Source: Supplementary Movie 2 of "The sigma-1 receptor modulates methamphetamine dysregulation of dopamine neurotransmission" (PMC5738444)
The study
The authors test what the sigma-1 receptor, an endoplasmic reticulum chaperone protein, does to the responses of dopamine neurons and dopamine transporter-expressing cells to methamphetamine (METH), using electrophysiology, dopamine measurements, imaging and rodent behaviour.

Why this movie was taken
It belongs to the intracellular calcium experiments. Cultured mouse midbrain neurons express the calcium sensor GCaMP6f (delivered by AAV1; brighter when calcium rises). Top row: neurons pretreated with vehicle, then 10 µM METH. Bottom row: neurons pretreated with 1 µM PRE-084, a selective sigma-1 receptor agonist (30 min in the methods), then 10 µM METH. Left: GCaMP6f in green; right: the same field as an intensity heat map (apparently purple/blue low, red high). Colour scales are matched between rows. The movie begins immediately after METH addition, so the baseline before the drug is not shown. The methods give 4 min 30 s of imaging after treatment; frame interval and clock are not given, and no scale bar is visible.

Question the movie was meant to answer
How does intracellular calcium behave over time in neurons exposed to METH, and does it differ with or without PRE-084 pretreatment?

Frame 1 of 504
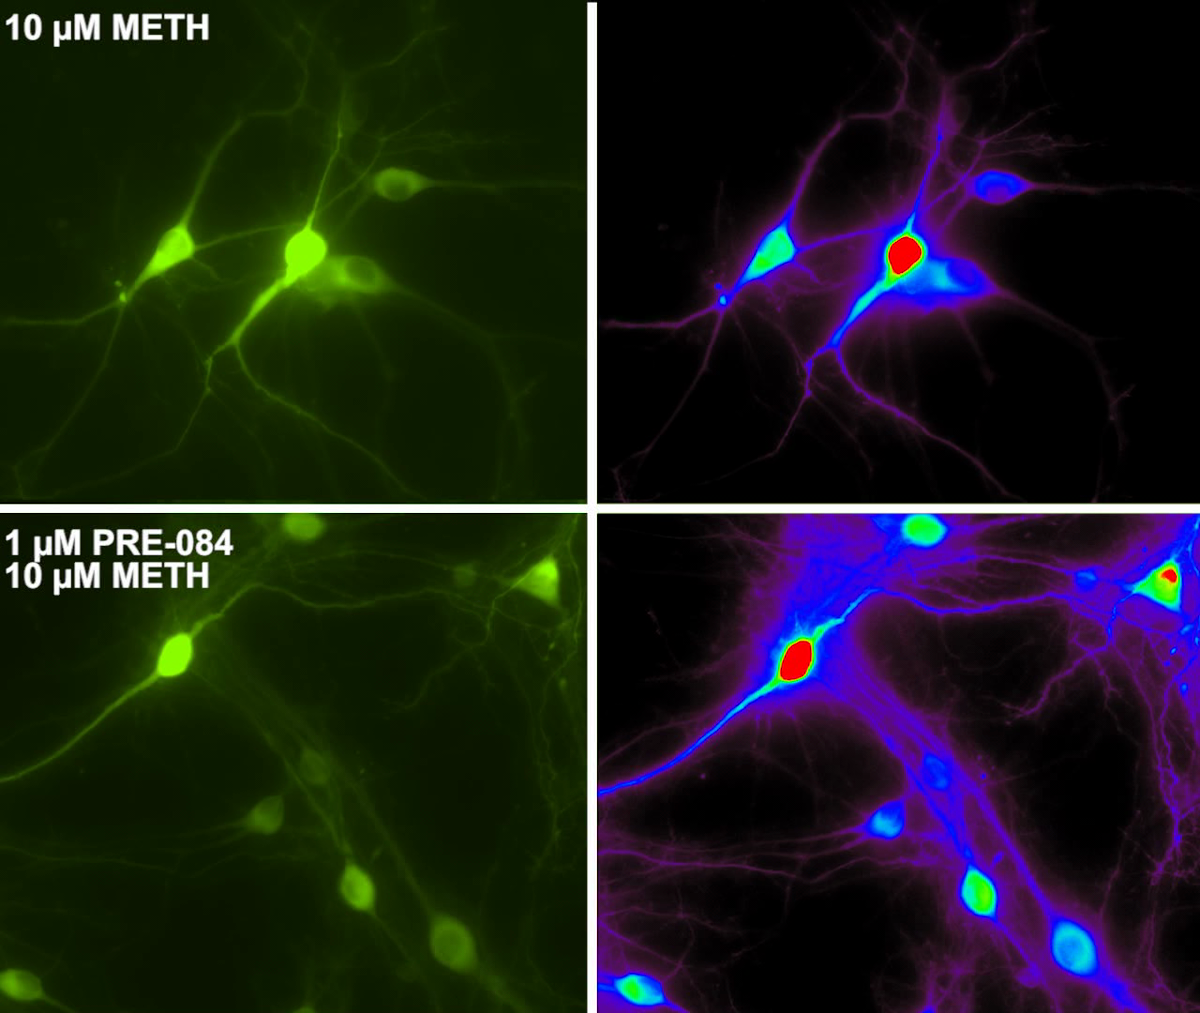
These are cultured midbrain neurons whose cytosolic GCaMP6f reports calcium in somata and neurites. From other work, dopamine neurons fire as pacemakers, admitting calcium through voltage-gated channels with each spike, while pumps, exchangers, mitochondria and the endoplasmic reticulum (ER) clear or store it. METH enters through the dopamine transporter, drives dopamine efflux and carries a depolarising current, so it can increase firing and calcium entry; release from the ER could add to this. The sigma-1 receptor sits at ER-mitochondria contacts, where it can modulate IP3 receptors, and can also influence plasma-membrane proteins. Activating it beforehand with PRE-084 tests whether it alters the METH response.

METH is already present, so this is not rest. In the vehicle field, one soma saturates the heat map and its thick proximal dendrite is also strong, while its three neighbours are dimmer, one with a darker centre that is probably its sensor-poor nucleus. The PRE-084 field has more cells, equally uneven: one soma saturates, another does so in part, and several are low. Brightness here mixes calcium with sensor expression, and the denser neurite mesh adds out-of-focus haze, so a single frame cannot rank the treatments. Nor does any marker identify which cells are dopaminergic. Changes within each cell will be the informative measure.

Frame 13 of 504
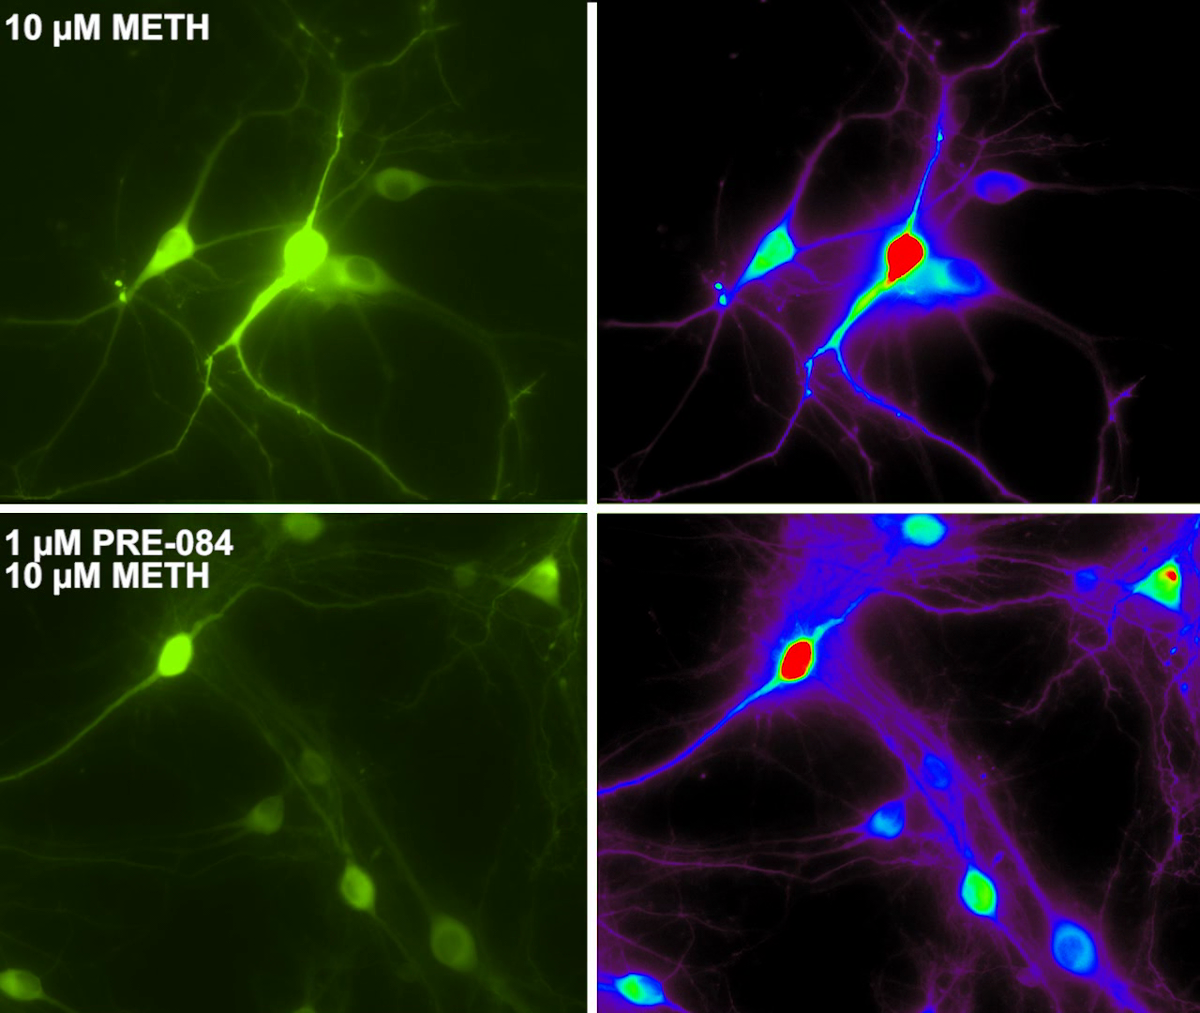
In the vehicle field, calcium rises through the brightest neuron as a whole-cell event. A small step along its proximal dendrite at frame 7 is followed at frame 12 by a sharp jump that raises the dendrite about 50% above its start: the saturated zone spreads from the soma into the dendrite's base, and the opposite dendrite and fine distal branches brighten together. No wavefront is resolved creeping outward, so a burst of action potentials opening voltage-gated channels across the arbor is the likelier source; a slower ER release wave fits less well, though ER could amplify it. A neurite at the field's edge takes the same two steps, so it probably belongs to this arbor. The adjoining soma and its process flicker up briefly at the jump; the small cell does not.

The PRE-084 field is not static either. The large soma at the bundle's far end, the soma at the top margin and the partly saturated one lose about 12 to 17% of their signal, while the other bundle somata and the dim neuron hold. A decline confined to some cells probably reflects calcium being cleared, although a slight focus change could contribute. Without a pre-drug baseline, neither the burst nor the decline can be assigned to a drug.

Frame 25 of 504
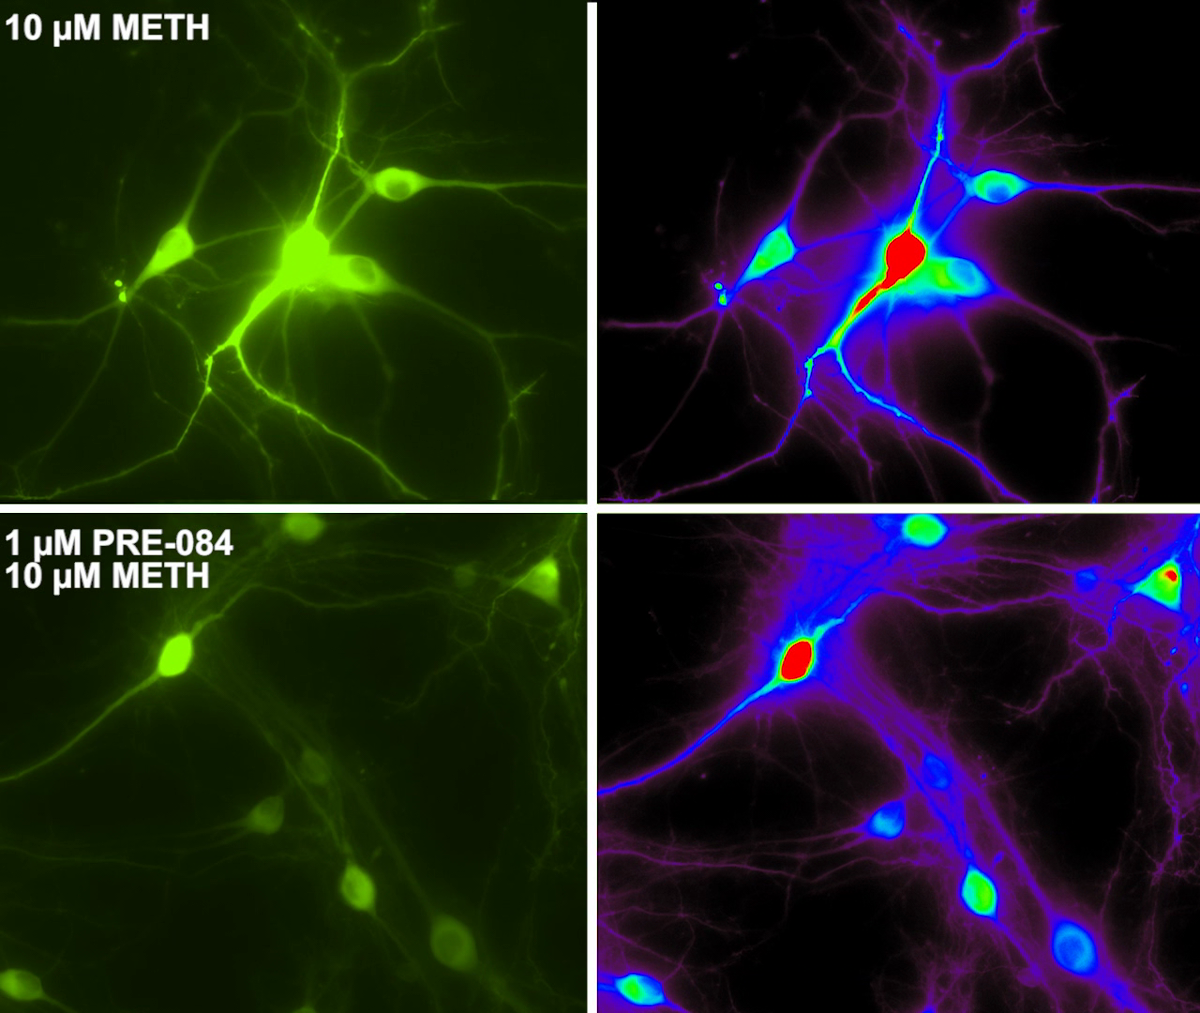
Calcium activity in the vehicle field now involves three neurons. The small, dim cell and the adjoining soma first jump together at frames 17 to 18, the small cell's signal about doubling before it falls halfway back. At frame 25 they jump again, much harder: the small cell's cytoplasm brightens around a darker centre, which supports a sensor-poor nucleus, and its long process and short branches light up with it. The brightest neuron, already high from its earlier burst, surges a little further at the same step, its saturated zone running down the proximal dendrite.

Simultaneous jumps, seen twice, fit a shared synaptic volley that triggers spikes and voltage-gated calcium entry in each cell, though contact between neurites does not prove a synapse. The partial fall between the two jumps shows that the first was a transient of its own, not slow loading toward the second. The far neuron gains only a few percent, gradually, so strong responses remain cell-specific.

In the PRE-084 field, the soma at the top margin regains its lost signal in two abrupt steps, at frames 15 and 22, the first together with its process running toward the saturated neuron. That is a fast calcium rise, probably spike-driven, so PRE-084 has not silenced this culture. Its other cells change little.

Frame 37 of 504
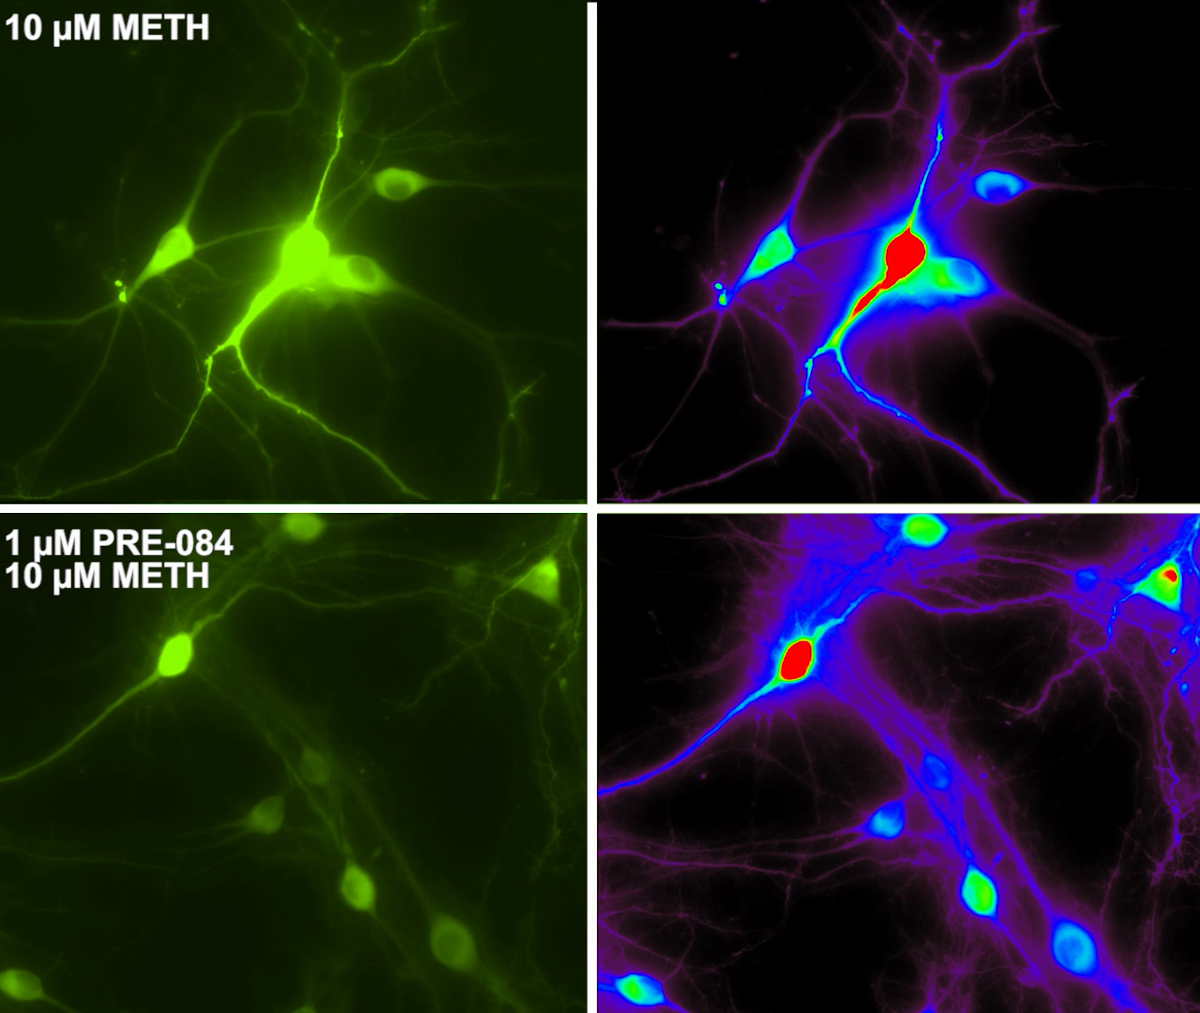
The two smaller vehicle neurons now recover from the shared event. The small, dim cell rises slightly further, holds near its peak, then falls steeply over the last frames, its cytoplasm and long process dimming together. Probably its spiking has stopped, so channel entry ends while pumps, exchangers, ER and mitochondria clear the load; the plateau would fit continued spiking, although the sensor's own unbinding also slows the visible decay.

The adjoining soma peaks near frame 30 and fades along with its own process, while its bright neighbour stays saturated into the proximal dendrite, so its brightening is largely a calcium transient of its own rather than glare. The brightest neuron's opposite dendrite and finer branches dim, but at frame 37 its proximal dendrite, fine branches and edge neurite step up again. It is therefore still receiving bursts, and does so while both partners are shutting down, so it is not bound to their timing.

The far neuron holds. In the PRE-084 field several somata, including the dim neuron and the bundle cells, take a very small shared step at frame 36, and the large bundle soma turns from fading to rising, about 10% above its earlier minimum.

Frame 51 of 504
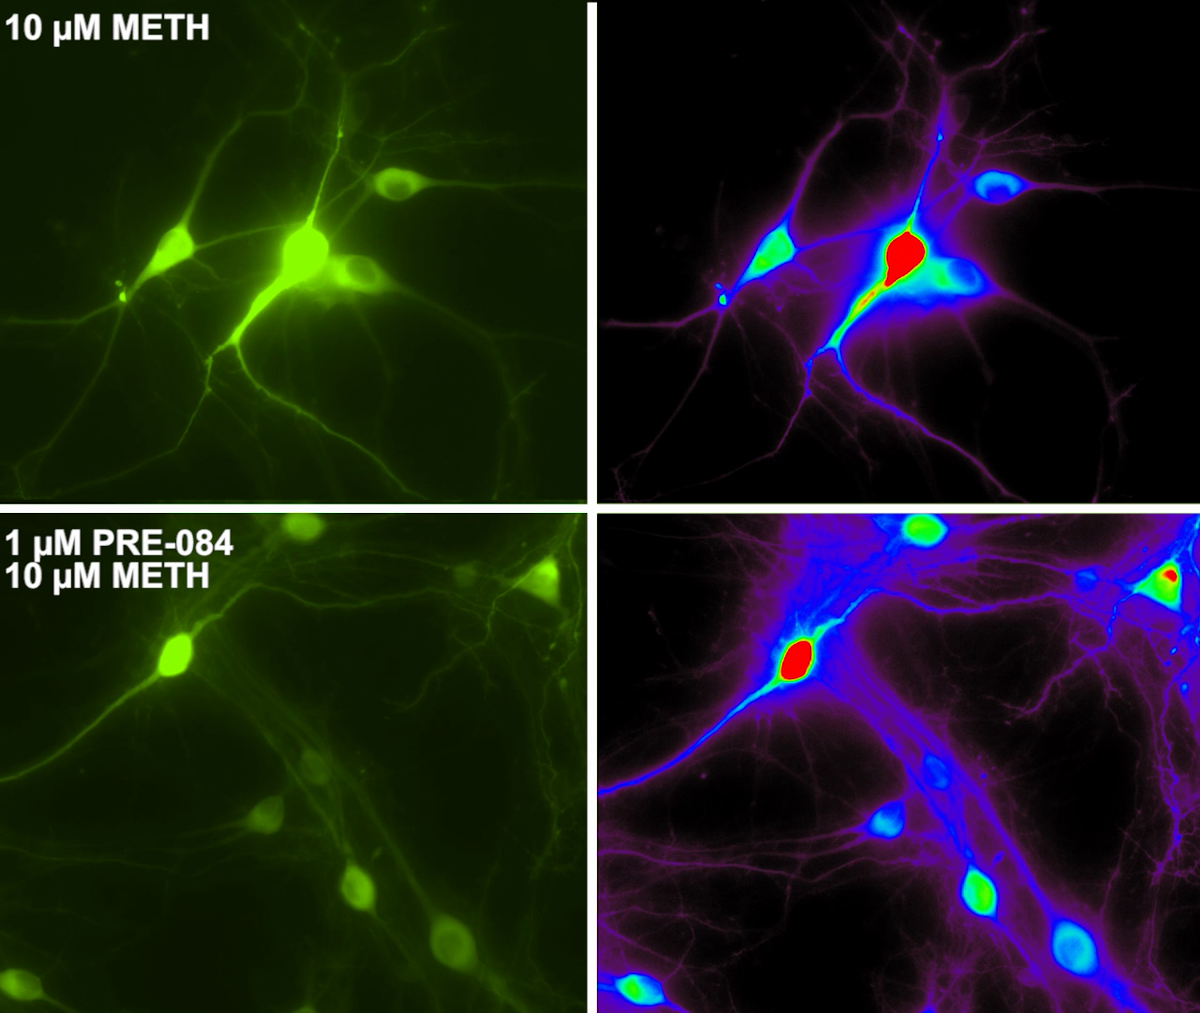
The vehicle neurons fire into another joint calcium event before the brightest one finally starts to clear. The two smaller cells make a modest shared rise at frame 41, then at frames 46 to 47 all three brighten together: the small cell regains much of its cytoplasmic signal and its long process, the adjoining soma rises by a similar step, and the brightest neuron's fine branches and edge neurite brighten too. Whole arbors rising within a frame or two again fit a volley of spikes opening voltage-gated channels.

Afterward the brightest neuron clears calcium without a new surge. Its fine branches and opposite dendrite dim, and the saturated zone in the proximal dendrite narrows, breaks from the soma and drops below the ceiling. That retreat need not mean calcium is flowing back to the soma: the thinner dendrite, with more pump-bearing membrane per volume, could simply fall below the display limit first. The small cell keeps more of its load to the end, so some firing may continue there.

The far neuron holds, which argues against bleaching or focus drift in this field. The large PRE-084 soma goes on rising slowly, by nearly 10%, without any sharp event.

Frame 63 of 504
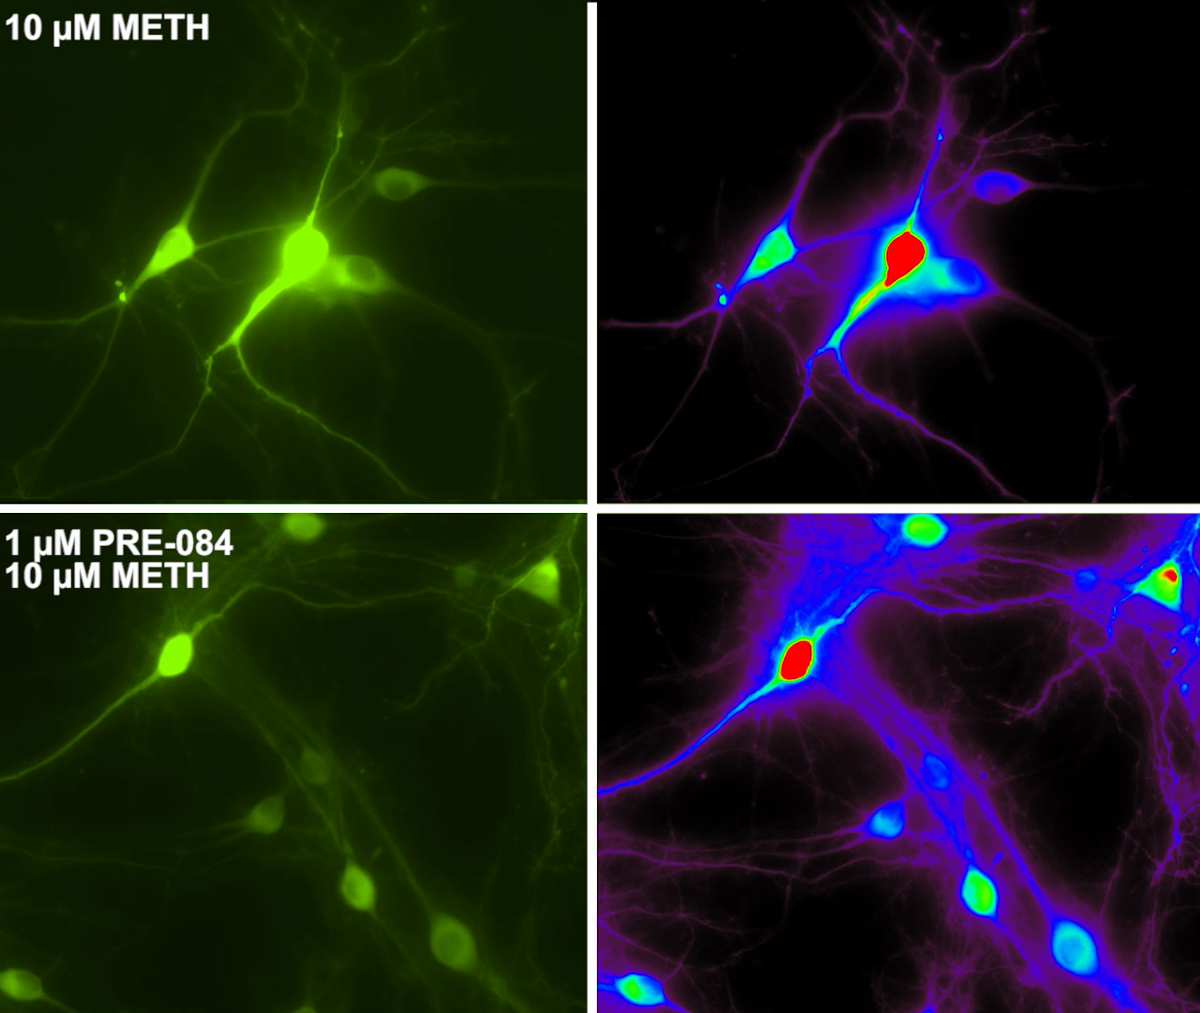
The small, dim vehicle neuron gives up the rest of its calcium while its two neighbours still fire. It shares one weak rise with the adjoining cell at frame 52, then drops in a step and keeps sinking, and its long process nearly disappears. This fits spiking that stopped after the last small volley, leaving pumps and exchangers to clear what remains; low-rate firing that then paused would look the same.

The brightest neuron does not follow it. Its proximal dendrite, fine branches and edge neurite edge back up to a small peak at frames 58 to 59, then slip below the display limit again. The adjoining soma and its process make a brief transient at the same moment, then fall to their lowest level of this interval. The adjoining cell has therefore fired once with the small cell and once with the brightest one, so it may receive input from both sources, or simply lie nearer threshold. The small cell stayed out of the second event, so joint firing of all three is not obligatory.

The far neuron holds, and the large PRE-084 soma continues its slow rise.

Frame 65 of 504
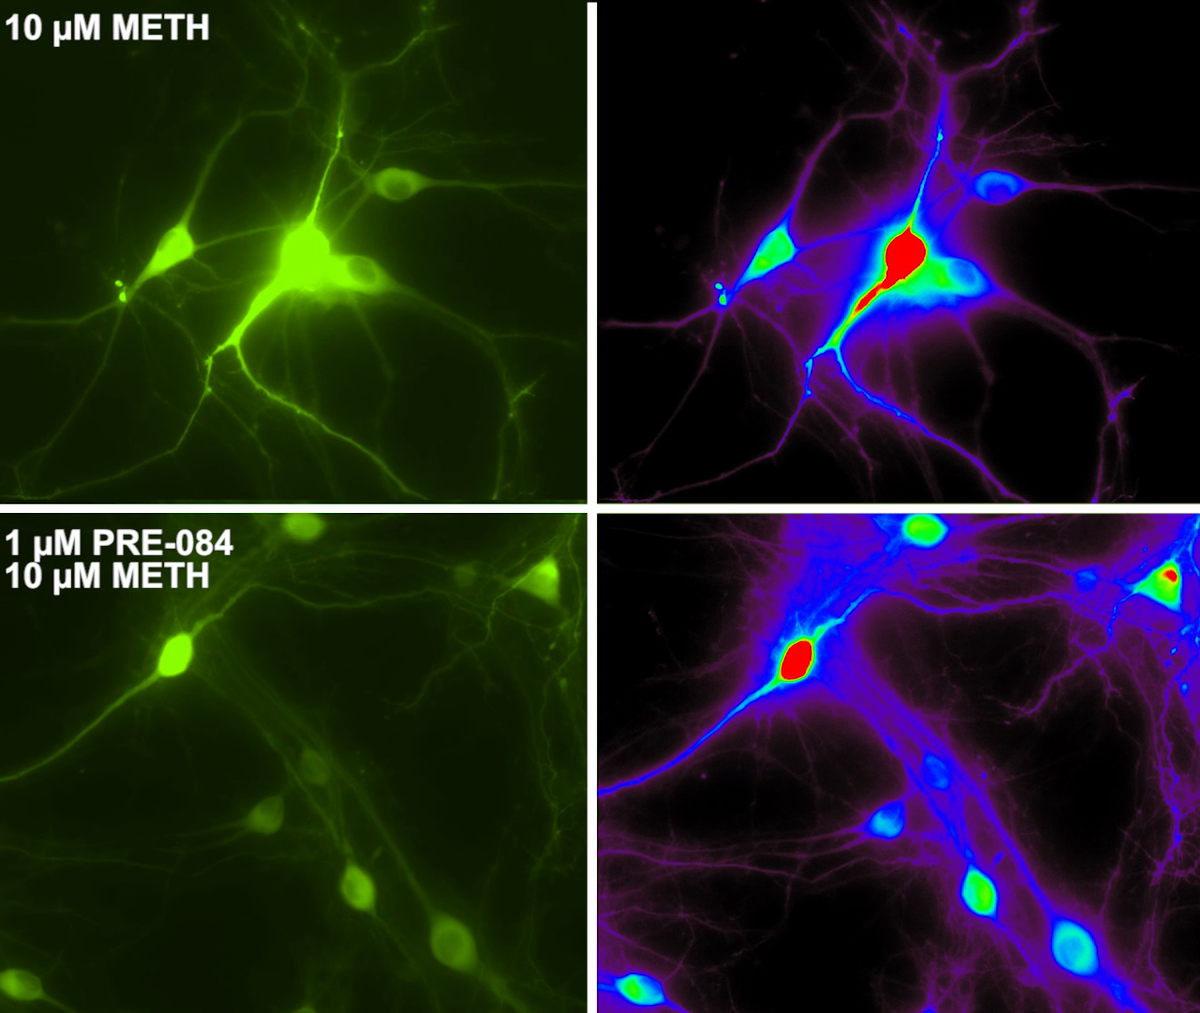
The vehicle neurons fire into another joint calcium event after a brief lull. The brightest neuron and its adjoining cell start first: the saturated zone re-extends into the proximal dendrite, and the adjoining soma brightens with its process. The small, dim cell holds its low level, then jumps a frame later, its cytoplasm lighting around the nucleus and its long process reappearing. Fine branches rise too, again favouring spike-driven channel entry across the arbor.

Repetition among the same three cells makes chance overlap less likely and supports intermittent network drive, perhaps recurrent excitation. The one-frame lag could mean the small cell is recruited downstream, or simply reaches spike threshold later; in the earlier strong events it rose in the same frame as the adjoining cell, so the lag is not a fixed delay. The edge neurite climbs in step with the brightest neuron's branches, as it did in that cell's first burst, which keeps the brightest neuron as its likely parent.

The far neuron hardly changes and PRE-084 cells stay steady over these few frames. Without a baseline, METH's contribution remains unproven.

